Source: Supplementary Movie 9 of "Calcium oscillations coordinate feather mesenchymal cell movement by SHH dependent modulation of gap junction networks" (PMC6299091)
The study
The authors culture pieces of embryonic chicken dorsal skin and image calcium in developing feather buds, using drugs and other perturbations to test the roles of calcium channels and gap junctions.

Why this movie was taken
It is a drug-treatment test. A feather bud in an H&H stage 35 skin explant carries a virus (RCAS) expressing the calcium sensor GCaMP6s (green, brighter when calcium rises) and mCherry (red, a reference for expression level, which varies between cells). The skin was pretreated for 30 min with 500 nM PMA, used here as a gap junction blocker (it activates PKC), before KCl was perfused to depolarise the cells. Left panel: green and red merged. Right panel: pseudocolour GCaMP6s/mCherry ratio of the same field; the colour scale is not given for this movie. Confocal time-lapse under bath perfusion; solution exchange takes up to about 2 min. The printed clock runs 00:00 to 08:59, apparently min:s, about 1.8 s per frame. The KCl timing is not stated in the caption. Scale bar 50 µm.

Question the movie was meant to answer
How does calcium in the cells of a PMA-pretreated feather bud behave over a recording in which KCl is applied, and where in the bud?

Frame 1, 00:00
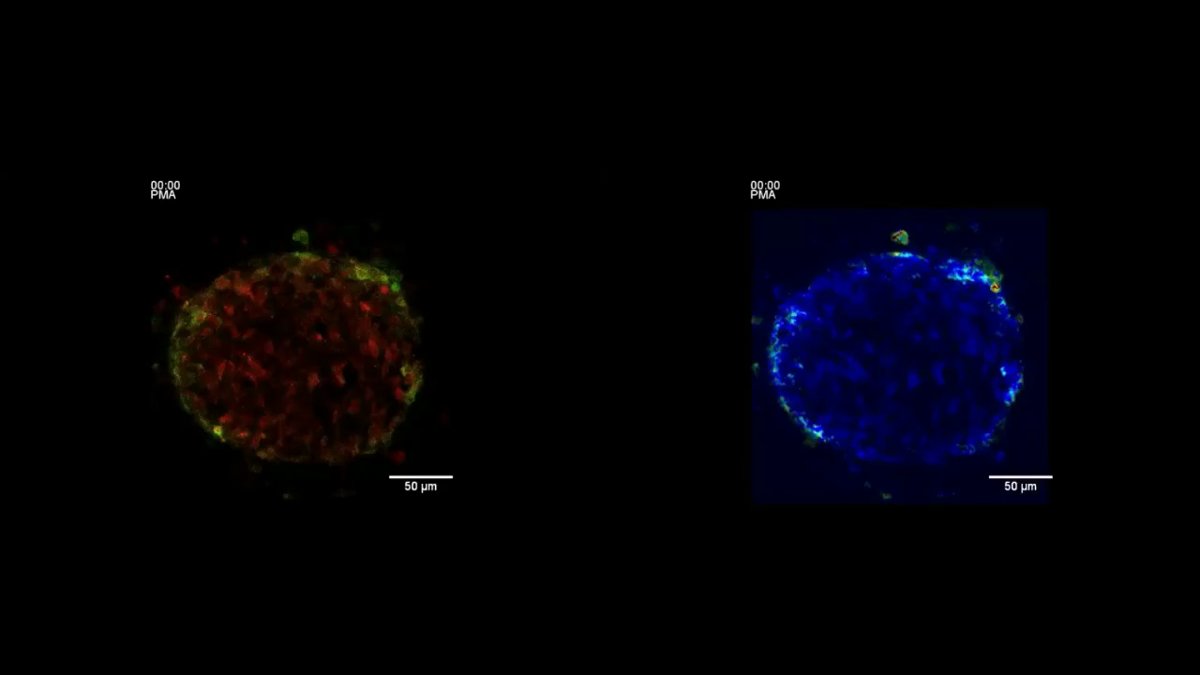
The feather bud is a dome of skin with a core of packed dermal mesenchyme under an epithelial sheet, and this optical section cuts across it. The mCherry-expressing cells filling the interior are probably mesenchyme. The thin rim is probably epithelium or the outermost mesenchyme, which the frame cannot settle.

Bud cells can take up calcium through plasma-membrane channels, including voltage-gated ones, and share ions and small messengers through gap junctions, so calcium activity can be coordinated across the tissue. KCl should depolarise the cells and open any voltage-gated calcium channels present. PMA activates PKC, which in many cells phosphorylates connexin 43 and reduces coupling, so the test is how calcium behaves when cells are less able to share signals. PKC also acts on channels and calcium handling, so PMA is not a clean block.

At the start, the core is at rest: its cells clearly express mCherry but have a uniformly low GCaMP6s/mCherry ratio, so low calcium rather than missing sensor is the likely reason. The rim has a higher, patchy ratio, and a few cells at or just outside the edge are highest. These may hold more calcium, perhaps through stress or damage, although weak mCherry there could also inflate the ratio. One frame cannot show whether any of this is changing.

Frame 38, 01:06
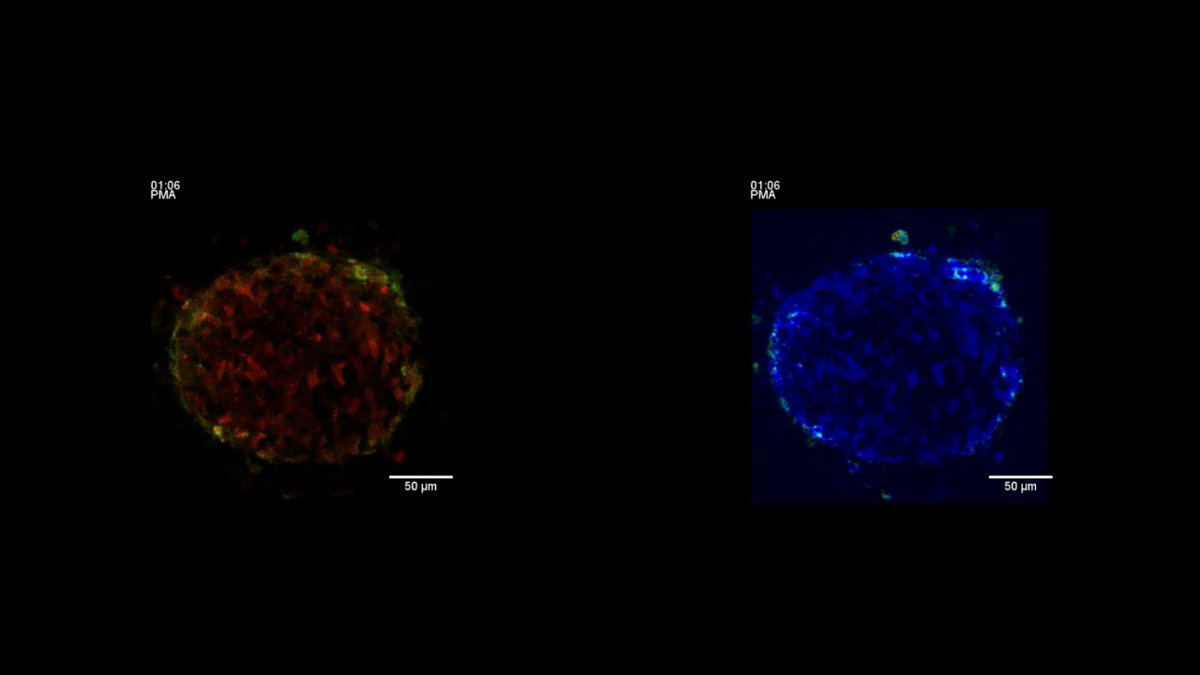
The bud core stays at rest through this first minute: its mesenchyme-like cells hold the same low GCaMP6s/mCherry ratio, and no cell flashes and no wave crosses the tissue. The printed label reads PMA alone, so this is baseline before KCl. A quiet core here shows only that PMA by itself does not raise calcium visibly in these cells; it says nothing about coupling.

The edge is the part that changes. GCaMP6s in the outermost cells falls by roughly a tenth while their mCherry holds, and the area of high ratio shrinks by nearly half, on the left flank, the lower left and the upper shoulder alike. The very high-ratio cell on the shoulder falls stepwise to a middling ratio as part of this. The edge cells may be recovering from a calcium load left by dissection or mounting, with pumps returning calcium to the ER or out of the cell. GCaMP6s bleaching is less likely as the whole cause, because the core loses proportionally less. The detached-looking round cell outside the bud stays high, so not every high-ratio cell settles.

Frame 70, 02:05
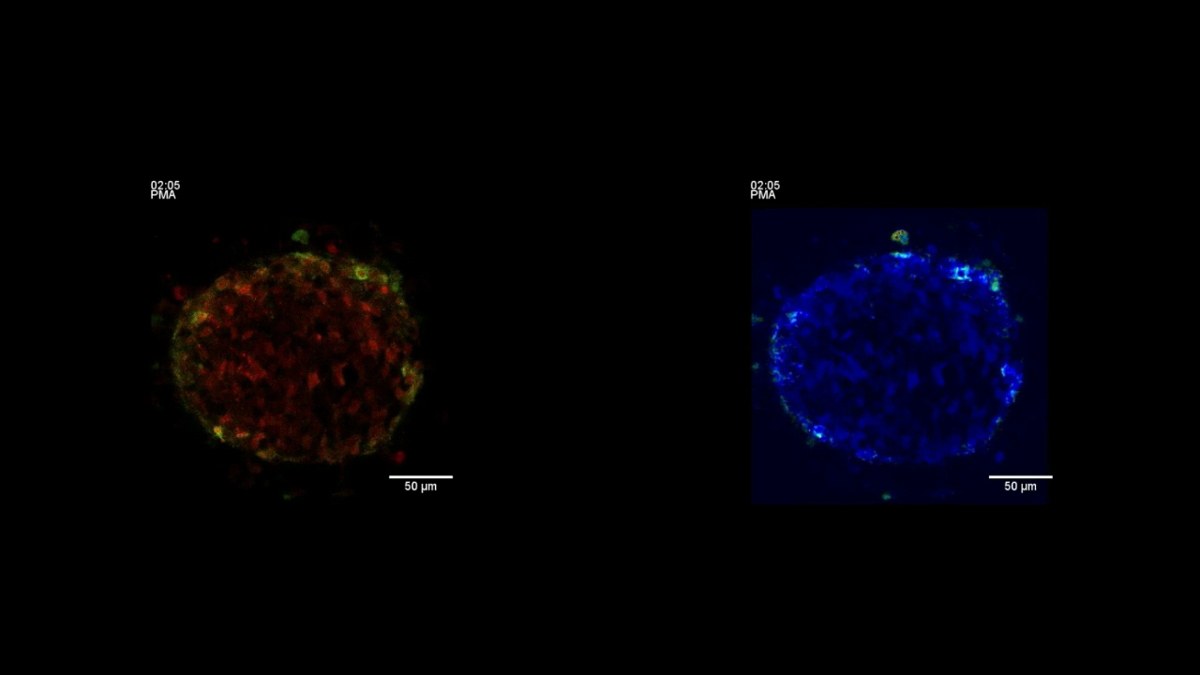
The bud core is still at rest two minutes in, under PMA alone according to the printed label: its mesenchyme-like cells keep a low GCaMP6s/mCherry ratio, with no wave or group of flashing cells. KCl has not been applied, so nothing here tests depolarisation or coupling.

A slight change appears in the outer cells over roughly the last 20 s. Several on the upper and right flanks show somewhat more GCaMP6s, and raised-ratio specks reach a little further inward. It cannot be a KCl response. The mCherry pattern shifts over the same seconds across the whole bud and dims at the left rim, so the optical section has probably moved to cut the edge cells at a slightly different depth. A spontaneous calcium rise confined to the edge is possible but less likely.

The shoulder cluster has stopped declining and now includes a clearer bright ring, probably cytoplasm around a nucleus that excludes the sensor. The same movement probably brings it into view, so it is weak evidence about calcium in that cell.

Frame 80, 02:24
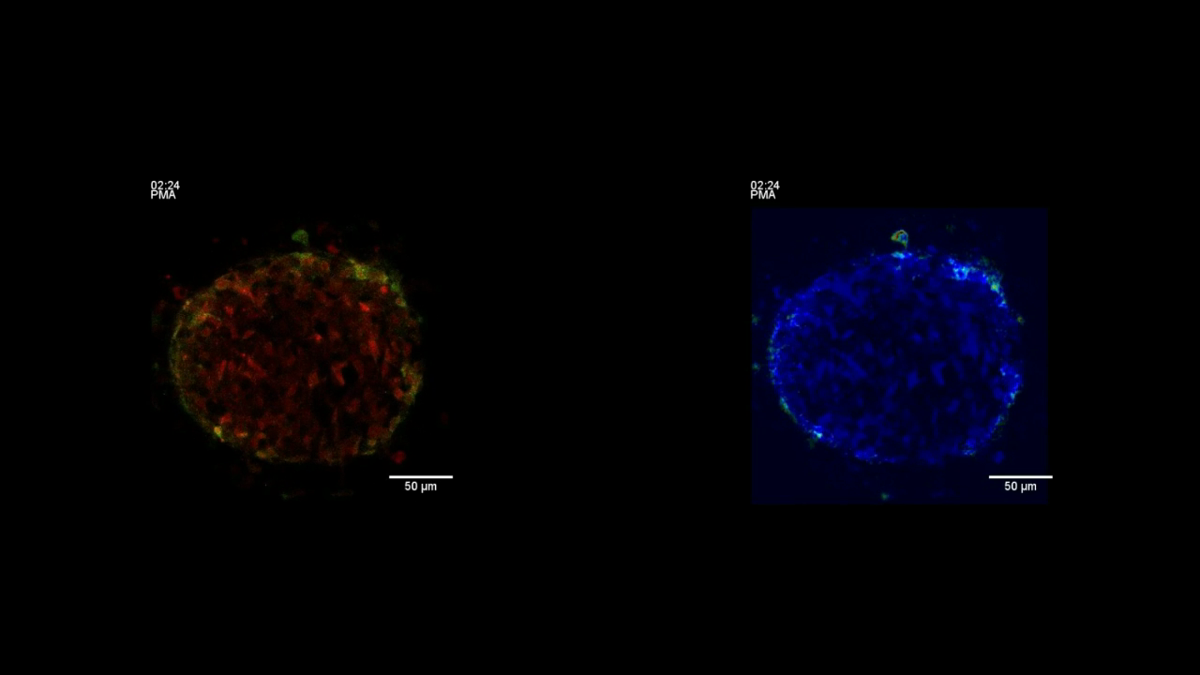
The bud core remains at rest under PMA alone: its mesenchyme-like cells keep the same low GCaMP6s/mCherry ratio, and no cell flashes or passes a rise to its neighbours. This is still baseline, so it says nothing about whether PMA has reduced coupling.

The outer cells lose their slight rise. GCaMP6s on the right and upper flanks returns to its earlier level, and the raised-ratio specks retreat to a thin, broken rim. The mCherry pattern of the whole bud returns to its earlier form in the same seconds. A reversible movement of the optical section therefore explains both the appearance of the edge rise and its loss better than calcium entering and leaving those cells.

The shoulder cluster loses its clear ring as the profiles of the detached cell and several core cells also change back, which fits the same movement better than calcium redistributing inside the cell.

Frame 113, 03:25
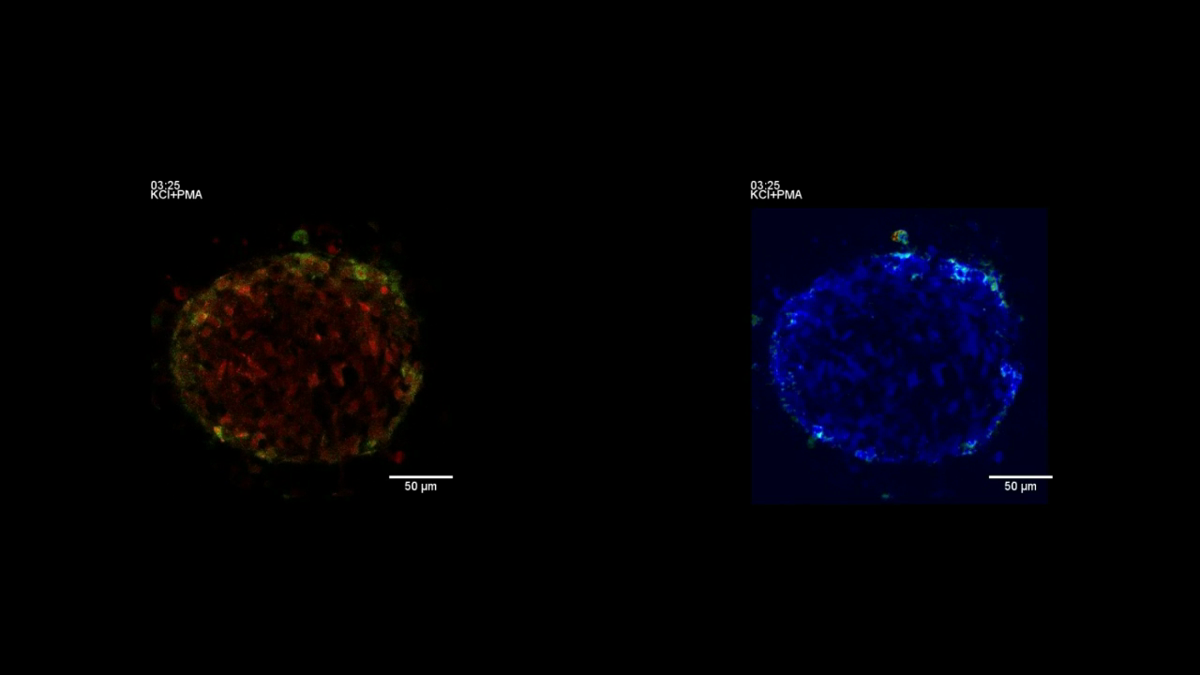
KCl is now being perfused: the printed label changes from PMA to KCl+PMA at 03:00, ending a baseline in which no core cell rose.

In the first 25 s after the switch, the core mesenchyme-like cells stay close to their low GCaMP6s/mCherry ratio, drifting up by only a few per cent, which is within the baseline range, and no wave crosses the bud. Because bath exchange takes up to about 2 min, potassium around the cells is probably still rising and may not yet be high enough to open many voltage-gated calcium channels.

By 03:25, the edge shows the first hints of change. A few cells just inside the upper edge have small raised-ratio patches, and cells along the lower right flank gain slightly more GCaMP6s with unchanged mCherry, while the left rim is no stronger. Superficial cells reached first by KCl could be starting to take up calcium, but the change must persist or spread to count as a response.

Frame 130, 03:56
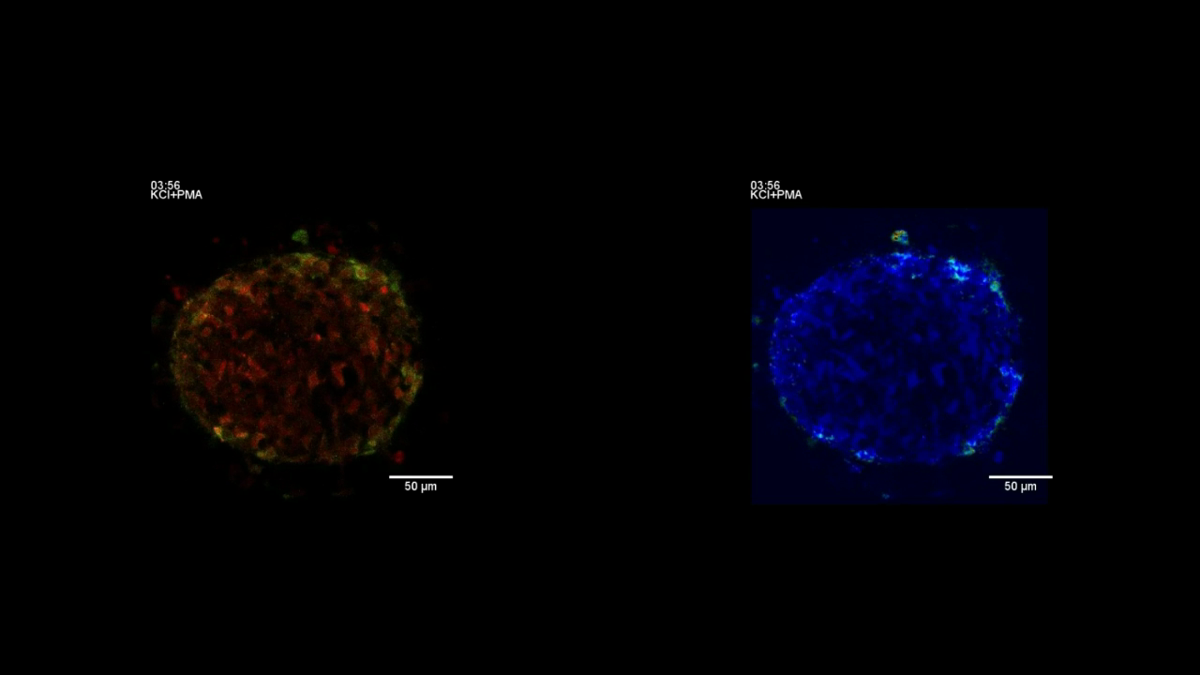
The bud core begins to respond between 03:25 and 03:56, less than a minute after the switch to KCl+PMA. GCaMP6s rises gently and smoothly across the mesenchyme while mCherry holds steady, lifting the core's average ratio by about 30% in this half minute; it leaves the baseline range at about 03:35 to 03:40. By 03:56 about nine in ten cell-sized areas of the core are above baseline. The change is weak, so it shows as a faint gain in the merged image and hardly registers in the ratio display. Potassium reaching the cells and opening voltage-gated calcium channels would produce this slow, shared onset.

The rise has no sharp front and no flashing cells, but the shallower core leads the deepest core by about 10 s. Potassium diffusing inward would give that order, and so could slow spread between cells.

The edge divides. Cells on the lower right flank brighten by about a quarter with unchanged mCherry, a likely early KCl response, whereas the left rim keeps fading and the upper cluster only flickers.

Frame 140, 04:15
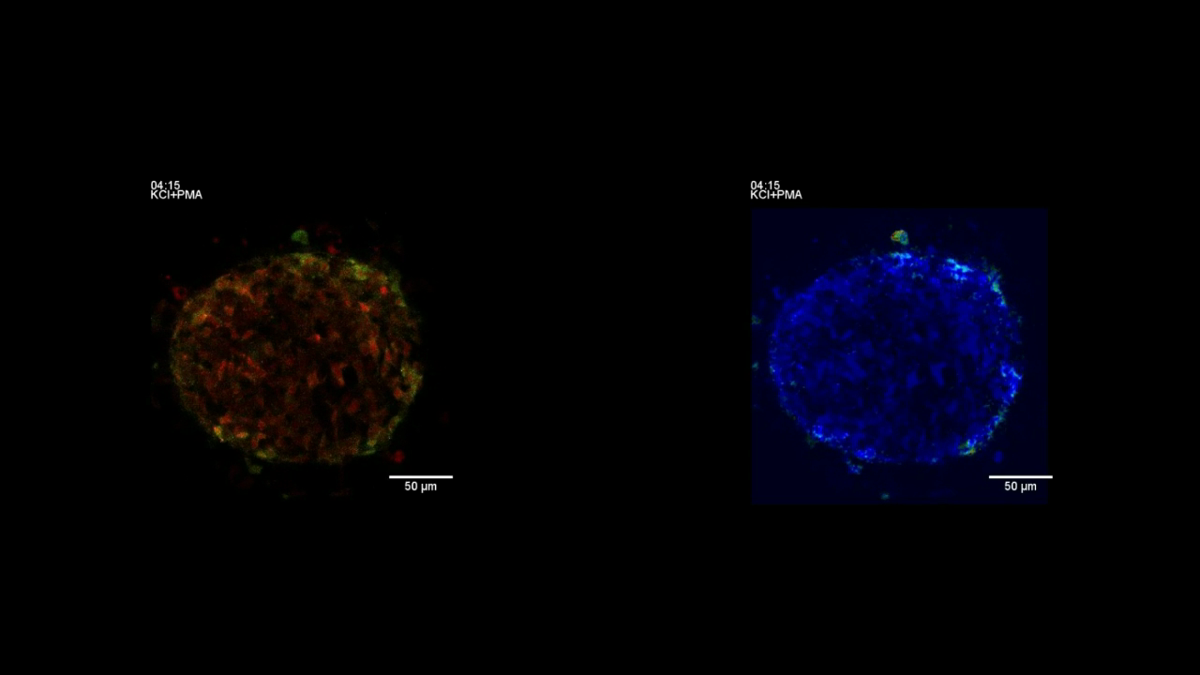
The bud core keeps taking on calcium, about 75 s after the switch to KCl+PMA. Its average GCaMP6s/mCherry ratio is now about 70% above baseline, up from 40% some 20 s earlier, with mCherry unchanged. The dim fill between the brightest mCherry cells gains GCaMP6s almost everywhere, so the response belongs to the mesenchyme as a whole and not to one group of cells. The gradual climb fits potassium still rising in the tissue during bath exchange, recruiting more voltage-gated channels and sustaining entry faster than pumps clear it, perhaps with store release.

No cell flashes and no front passes between neighbours. Cells that each respond to their own depolarisation would rise together like this, so a shared rise does not show that coupling survives PMA.

At the edge, the lower right flank holds its early gain and strengthens slightly, but the left rim continues to thin and the shoulder cell weakens. The standing high ratio there is falling just as the core rises, so it is not driven by KCl in the same way.

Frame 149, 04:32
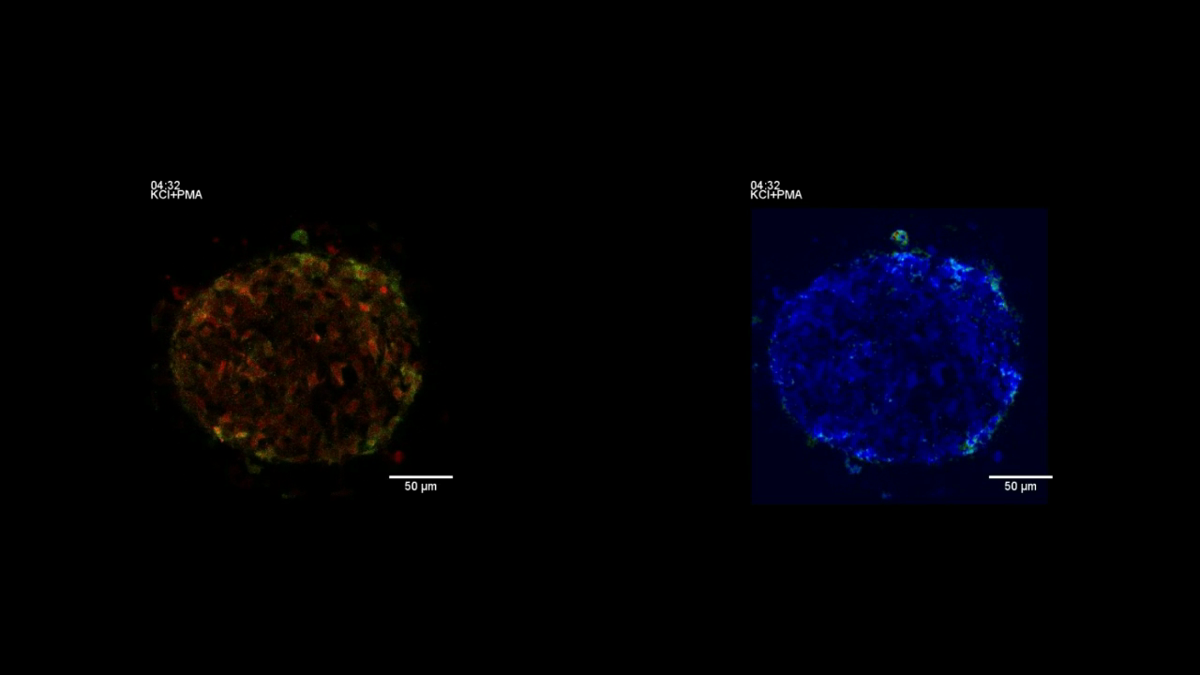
The bud core's calcium response is now tissue-wide, about 90 s after the switch to KCl+PMA: its average GCaMP6s/mCherry ratio has doubled from baseline, with mCherry unchanged, and nearly every part of the core has gained GCaMP6s. The rise continues smoothly, as expected while potassium climbs and voltage-gated channels stay open, though release from internal stores may add to it.

Cells differ in strength on top of this shared rise. A group left of centre is now pulling ahead, and the raised-ratio specks that appear there and elsewhere from about 04:21 mark the cells that first become bright enough to register in the ratio display. They are therefore the strongest responders, not the only ones. The group climbs at the same time as the tissue around it, with no front leaving it, so its cells probably have more channels or slower clearance than their neighbours.

Separate responses to a shared depolarisation would look like this with or without PMA reducing coupling. At the edge, the lower right flank stays raised while the upper shoulder and left rim keep weakening.

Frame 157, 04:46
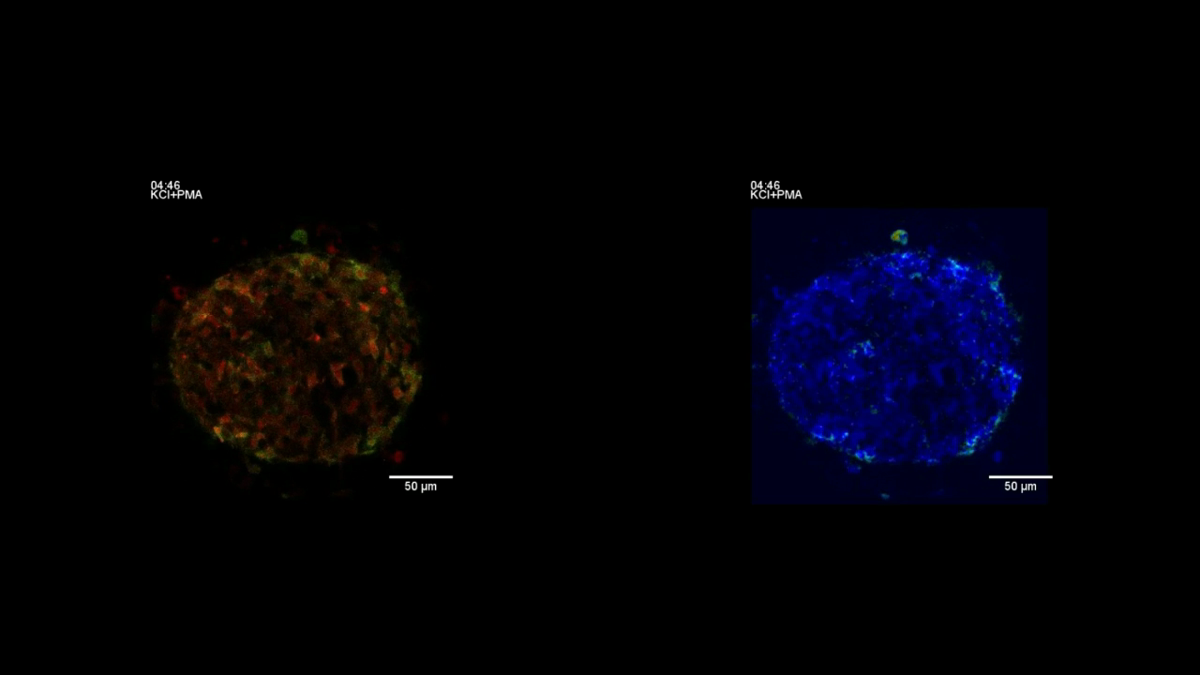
The bud core is still filling with calcium, about 105 s after the switch to KCl+PMA. Its average GCaMP6s/mCherry ratio reaches about 2.3 times baseline, and in most of the mesenchyme GCaMP6s is visibly stronger in the merged image. The steady climb over more than a minute is far too slow for a single burst of channel opening; it fits potassium rising gradually in the tissue and sustaining entry through voltage-gated channels, perhaps with store release.

The cells left of centre respond most. Between 04:32 and 04:46 the small cluster there fills into a patch about the size of a cell or two, four to six times above its own baseline, with its left-hand neighbours close behind. Cells further out have risen about threefold or less over the same period, so the patch stands above a graded response, not a silent background.

No front leaves the patch. Differences between cells that coupling would normally even out could survive under PMA, but unequal channel numbers alone could also produce them. The upper shoulder and left rim keep fading, while the lower right flank stays raised.

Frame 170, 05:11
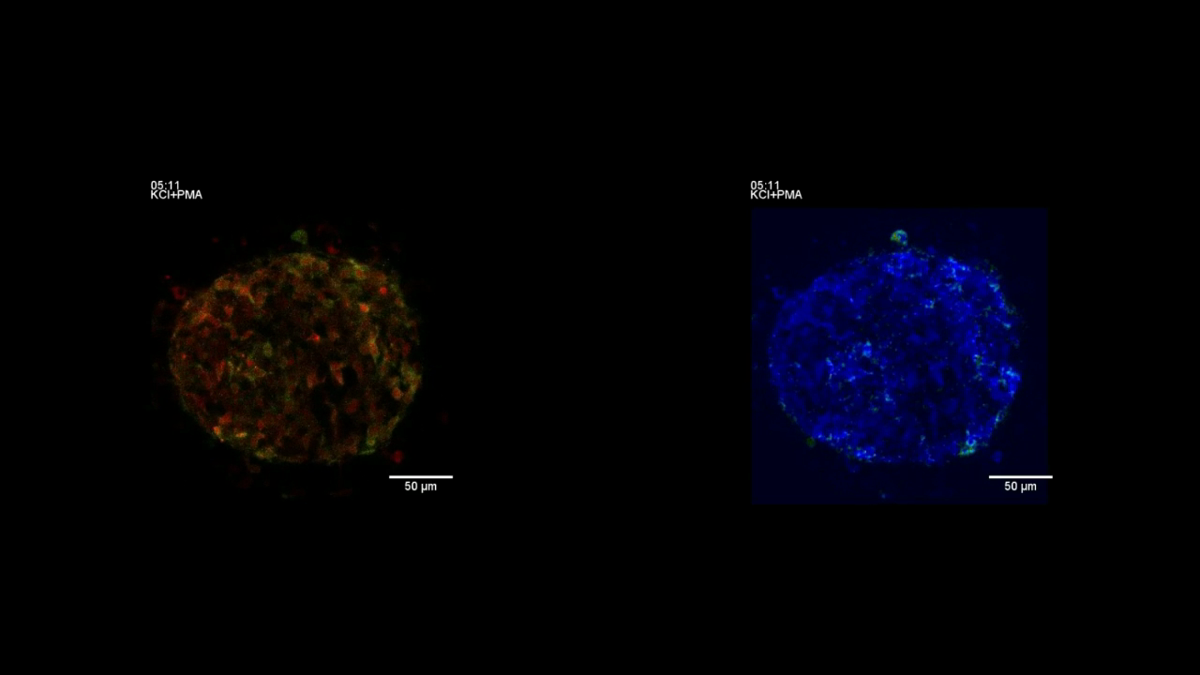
The bud core's calcium response reaches its peak at about 05:11, some 130 s after the switch to KCl+PMA. The average GCaMP6s/mCherry ratio is about 2.5 times baseline with mCherry unchanged, and about 95% of the core has risen detectably. The climb slows over the last 15 s, so entry and clearance are coming into balance as bath exchange finishes.

The strongest cells stand out more clearly. The first ones left of centre hold a ratio about six times their baseline, cells beside and below them join in the ratio display from about 04:57, and further patches emerge inside the right flank and toward the upper right. Since the whole core had already been rising, these sites are probably cells reaching a visible level, not a signal spreading from the first cells. Their similar timing far apart, with no front between them, favours separate responses to the same depolarisation.

The upper shoulder loses most of its original high ratio in this interval. Its GCaMP6s falls much more than its mCherry, so lower calcium or bleaching is likelier than cells simply leaving the section.

